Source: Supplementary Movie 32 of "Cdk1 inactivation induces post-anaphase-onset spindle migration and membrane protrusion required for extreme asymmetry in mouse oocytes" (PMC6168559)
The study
The authors film live mouse oocytes, removed from their surrounding follicle cells, around anaphase of the first meiotic division. They study how spindle position and behaviour relate to changes at the cell surface and to division.

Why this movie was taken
It shows an untreated oocyte whose spindle lies at the oocyte centre at anaphase-onset, for comparison with oocytes whose spindles lie at the cortex. Single panel: brightfield shows the whole oocyte, merged with a maximum projection of the fluorescence. Going by the companion movies (this movie's own legend was not available), green is SiR-Tubulin (spindle microtubules) and red is H2B-RFP (chromosomes). Confocal stacks covered about 50 µm in 3.5 µm steps, one every 5 min. The printed clock is hours:minutes relative to anaphase-onset (00:00), running from -00:15 to 01:15 over 19 frames. No scale bar is visible in the frames seen.

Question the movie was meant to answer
When the spindle is central at anaphase-onset, what happens to the spindle, chromosomes and cell surface over time, and where on the surface do any changes occur?

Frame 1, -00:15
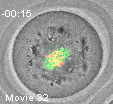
The mouse oocyte is a very large cell that must divide very unequally, keeping nearly all its cytoplasm and discarding one chromosome set in a small polar body. It builds its meiotic spindle without centrioles, and the spindle aligns paired homologous chromosomes until the anaphase-promoting complex triggers destruction of securin and cyclin B1, releasing separase to split the pairs. In other work on mouse oocytes, actin normally moves the spindle to the cortex before anaphase, and Ran-GTP around the chromosomes remodels the nearby cortex, marking where the polar body will form. An oocyte entering anaphase with a central spindle therefore tests whether division can proceed with the chromosomes far from any cortex, and which part of the surface would respond.

Fifteen minutes before anaphase-onset, this oocyte is still in metaphase I. SiR-Tubulin shows a barrel-shaped bipolar spindle, about a third of the cell's diameter long, lying obliquely near the centre with neither pole touching the cortex. H2B-RFP marks chromosomes in a broad band across its equator, not yet in two sets; the projection probably widens that band. The cell outline is round and smooth inside the zona pellucida, with no bulge or furrow, so the cortex shows no visible polarity in shape yet.

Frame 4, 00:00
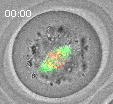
The oocyte has just entered anaphase I, and the split happens while the spindle is still central. From -00:15 to -00:05 the metaphase spindle barely changed, holding its position and length. In the last five minutes it lengthened by roughly 30%, extending at both ends along the same oblique axis, while SiR-Tubulin thinned across the midzone and stayed denser toward the narrowing poles. The H2B-RFP band spread along that axis but has not resolved into two sets, so homologues are probably only starting to part and spindle elongation leads their separation.

This abrupt switch fits separase cutting arm cohesin once securin and cyclin B1 have fallen, although neither protein is labelled here. Falling Cdk1 activity probably also lets antiparallel microtubules slide apart and lengthen the spindle. Growth at both ends leaves the spindle's midpoint near the oocyte centre, with both poles still well short of the surface. The cortex remains round and smooth, so anaphase has begun without any visible cortical deformation.

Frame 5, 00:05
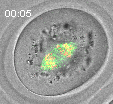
The homologues have now parted: within five minutes H2B-RFP has resolved from one band into two sets, whose centres sit roughly half a spindle length apart. Because SiR-Tubulin shows the spindle lengthening only by about a tenth, most of this separation is probably anaphase A, with kinetochore fibres shortening and drawing chromosomes poleward. Microtubules still bridge the gap, the likely beginnings of a central spindle.

The cortex responds at the same time. The round oocyte becomes oval along the spindle axis, its two ends moving outward beyond the poles while the flanks beside the spindle equator flatten, more clearly on one flank. The spindle stays central and its poles remain well short of the surface, so pole contact is not pushing the membrane out. More probably, spindle- or chromosome-derived signals act at a distance, with RhoA-driven actomyosin tightening around the equator, relaxation near the poles, or both. No furrow or discrete polar-body bulge is visible yet.

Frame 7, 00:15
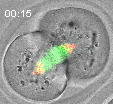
The oocyte is now cleaving between its two chromosome sets, splitting into two lobes of similar size instead of budding off a small polar body. By 00:10 a furrow had indented the flank that flattened more, while the opposite flank was only shallowly bent. By 00:15 both sides had folded in sharply, the leading one reaching the spindle's edge, which supports active equatorial constriction, although polar relaxation could still contribute. At anaphase-onset the spindle's midpoint lay about a tenth closer to the leading flank, so a midzone cue could have reached it sooner; uneven RhoA or myosin activity around the ring is another possibility.

The chromosome sets have nearly doubled their separation and now occupy the spindle's ends. The SiR-Tubulin spindle itself lengthened by only about a twentieth, so most of this separation comes from chromosomes moving poleward along it, though loss of pole microtubules could hide some elongation. SiR-Tubulin now fills the space between the sets as a central spindle, still broad and unpinched. In other cells, centralspindlin and Ect2 activate RhoA here, a plausible cue for this furrow near the spindle midzone. Neither chromosome set has reached the cortex.

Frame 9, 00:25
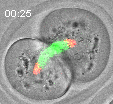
The furrow now squeezes the central spindle, forcing its microtubules into a tighter bundle as the oocyte divides into two similar-sized lobes. The trailing furrow has caught up by 00:25, so the cortex closes in on the midzone from both sides. The spindle is about a fifth narrower and, nearly straight at 00:15, progressively bows away from the flank that furrowed first. The leading furrow probably pushes the midzone sideways, though rotation of the lobes or elongation under confinement could also bend it.

The chromosome sets move apart by about another 15% in a straight line, more slowly than before. The end-to-end span of SiR-Tubulin hardly changes, but its path between the sets is now curved and probably longer, so anaphase B may continue through midzone sliding. Each H2B-RFP set becomes more compact and overlaps less with SiR-Tubulin, suggesting that kinetochore fibres and pole microtubules are being lost while midzone bundles persist. Each set still lies deep inside its lobe, and the surface over it shows no polar-body bulge. The thick microtubule bridge has not yet narrowed to a midbody, so abscission is still ahead.

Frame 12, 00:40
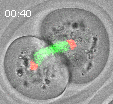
The oocyte moves from pulling its chromosomes apart to pinching the bridge between two similar-sized cells. After a small further gain by 00:30, the H2B-RFP sets stay about the same distance apart through 00:40, so anaphase B has largely ended. Microtubule sliding may have stopped, or the spindle may no longer transmit its force to the chromosomes.

The furrow becomes the spindle's narrowest point, with microtubules fanning wider on either side; the darker band there partly reflects the brightfield shadow and is not proof of denser tubulin. SiR-Tubulin thins near the chromosomes and overlaps H2B-RFP less, strengthening the case that kinetochore fibres are being lost while midzone bundles persist. The spindle swings slightly, mostly by 00:30, and straightens through the furrow but still bends in one lobe. Rotation of the rounded lobes probably contributes alongside furrow pressure.

Both chromosome sets remain deep, with no polar-body bulge over either. The bridge is still too thick to be a mature midbody.

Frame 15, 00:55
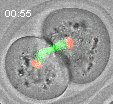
The oocyte is tightening its spindle bridge toward a midbody while the chromosome sets reverse direction. The SiR-Tubulin waist narrows from 00:40 to roughly two-thirds of its width by 00:55, flaring on both sides. The contractile ring is probably compacting overlapping midzone microtubules, but the bridge persists and abscission is not evident.

Anaphase B is over: the H2B-RFP sets move back toward the furrow, their separation falling by about a tenth while the lobes barely change shape. Both sets approach the furrow, but the SiR-Tubulin arms keep nearly the same length, so the chromosomes close the gap to the microtubule ends. Shrinking arms therefore do not readily explain the movement; elastic or cytoplasmic recoil, new microtubule contacts or tilting out of the imaging plane could contribute.

The sets also broaden into plates across the spindle axis, with more H2B-RFP and SiR-Tubulin overlap. This tempers my earlier inference of steady microtubule loss there; early meiosis II microtubule assembly is possible, but projection could produce the same overlap. Both sets remain deep, with the cortex above them smooth.

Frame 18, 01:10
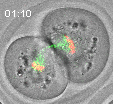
The oocyte is dismantling its anaphase spindle while keeping a compact midbody in the furrow. The SiR-Tubulin bridge narrows further through 01:05, then the arms thin sharply by 01:10, most severely just inside the smaller lobe, where only sparse signal joins the midbody to the chromosome-side microtubules. Antiparallel bundles held by crosslinkers such as PRC1 probably resist this disassembly. A connection still crosses the furrow, so abscission is not shown.

The inward chromosome movement has stopped: separation stays nearly constant, so whatever drew the sets toward the furrow no longer acts effectively, even as the arms thin. Microtubules persist beside both sets, increasingly overlapping H2B-RFP in the smaller lobe and fanning toward a lengthening, curved plate in the larger one. This modestly strengthens the case for early meiosis II assembly, when Cdk1 activity normally rises again and Ran-GTP promotes nucleation around chromosomes, but neither set has a clear bipolar spindle and remnants of the first spindle could look similar.

Both sets remain deep, and the lobes' outer surfaces stay smooth.

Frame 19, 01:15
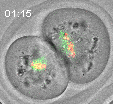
The oocyte has lost its last visible microtubule link between the two lobes, leaving two separate chromosome-associated arrays. The SiR-Tubulin focus in the furrow and both arms leading to it disappear within five minutes, while signal persists around both chromosome sets, so a general loss of dye signal is unlikely. The midbody bundles therefore resisted disassembly only briefly. They may have depolymerised or been severed, though the focus could have left the imaged stack. The lobes barely change shape, and a thin membrane bridge could remain, so abscission is still unproven.

In the smaller lobe, microtubules retract toward the chromosomes and now flank both sides of the plate, strengthening the case for meiosis II assembly. In the larger lobe, they spread alongside a longer, looser plate, mainly facing the furrow, and neither array is clearly bipolar. The chromosomes remain deep beneath smooth outer cortex: this central spindle was followed by equatorial furrowing into two similar-sized lobes, with no small polar-body bulge.

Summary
The mouse oocyte normally divides unequally because its spindle moves toward the cortex before anaphase and then, after anaphase-onset, pushes into the membrane to form a small protrusion [PMC7341875]. Here the metaphase spindle sat centrally at -00:15 beneath a smooth, round surface. It lengthened by about 30% at 00:00, still central, and the homologues had parted by 00:05, as the oocyte elongated along the spindle axis and flattened beside the equator. Separase and falling Cdk1 activity probably drive this switch, though neither is labelled.

A furrow indented one flank by 00:10 and both by 00:15, while the chromosomes moved out to the ends of a spindle that lengthened little more. The furrow then squeezed the central spindle into a bent bundle by 00:25. Anaphase B had largely ended by 00:30–00:40. The bridge narrowed toward a midbody by 00:55, while the chromosome sets moved back toward the furrow. The spindle arms thinned by 01:10, and the last visible microtubule link vanished by 01:15. Each of two similar-sized lobes kept one chromosome set with its own microtubules, possibly the start of meiosis II assembly. Abscission was not demonstrated.

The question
With a central spindle, homologues separate and the spindle elongates without its poles touching the cortex. The surface changes in two places: the polar ends move outward as the equatorial flanks flatten (00:05), then the equator furrows on both sides (00:10–00:25). No small polar-body bulge forms, and division yields two similar-sized lobes (00:55, 01:15), the smaller with about 45% of the visible area. In companion oocytes with one spindle pole at the cortex (Movies 3 and 33), the membrane instead bulges around that pole by 00:10 and a small cell is pinched off. The movie answers clearly for the sequence and location in this oocyte. It answers only partly for mechanism: actin, myosin and RhoA are unlabelled, so equatorial contraction and polar relaxation cannot be separated, and one oocyte cannot show how general this is. In other work, drug-treated mouse oocytes with central chromosomes at anaphase-onset also divided into similar-sized cells [PMC3256179].

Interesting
1. The chromosome sets move back toward the furrow between 00:40 and 00:55, although the microtubule arms hardly shorten. Recoil or new microtubule contacts may draw them in. I am fairly sure of the shift, and chromosome separation also falls late in companion Movies 3 and 31, but I am unsure of the cause and tilt could contribute. Tracking in 3D and laser-cutting one spindle arm would test this.

2. One flank furrows first, and the spindle bows away from it. At anaphase-onset the spindle's midpoint lay about a tenth closer to that flank, and it was also slightly displaced toward the end that became the smaller lobe. In companion Movie 31, a spindle lying along one side is followed by a furrow starting from that side. Midzone proximity is therefore a good candidate, though uneven cortical contractility is not excluded. Imaging RhoA activity and myosin, with 3D spindle distances, would separate these.

3. At 01:15 the smaller lobe's compact plate has microtubules on both sides, while the larger lobe's longer plate has them mainly facing the furrow. The lobes may differ in meiosis II assembly, or spindle remnants may persist unequally. My confidence is low, given the projection and the movie's end. Longer imaging with pole and kinetochore markers would tell.

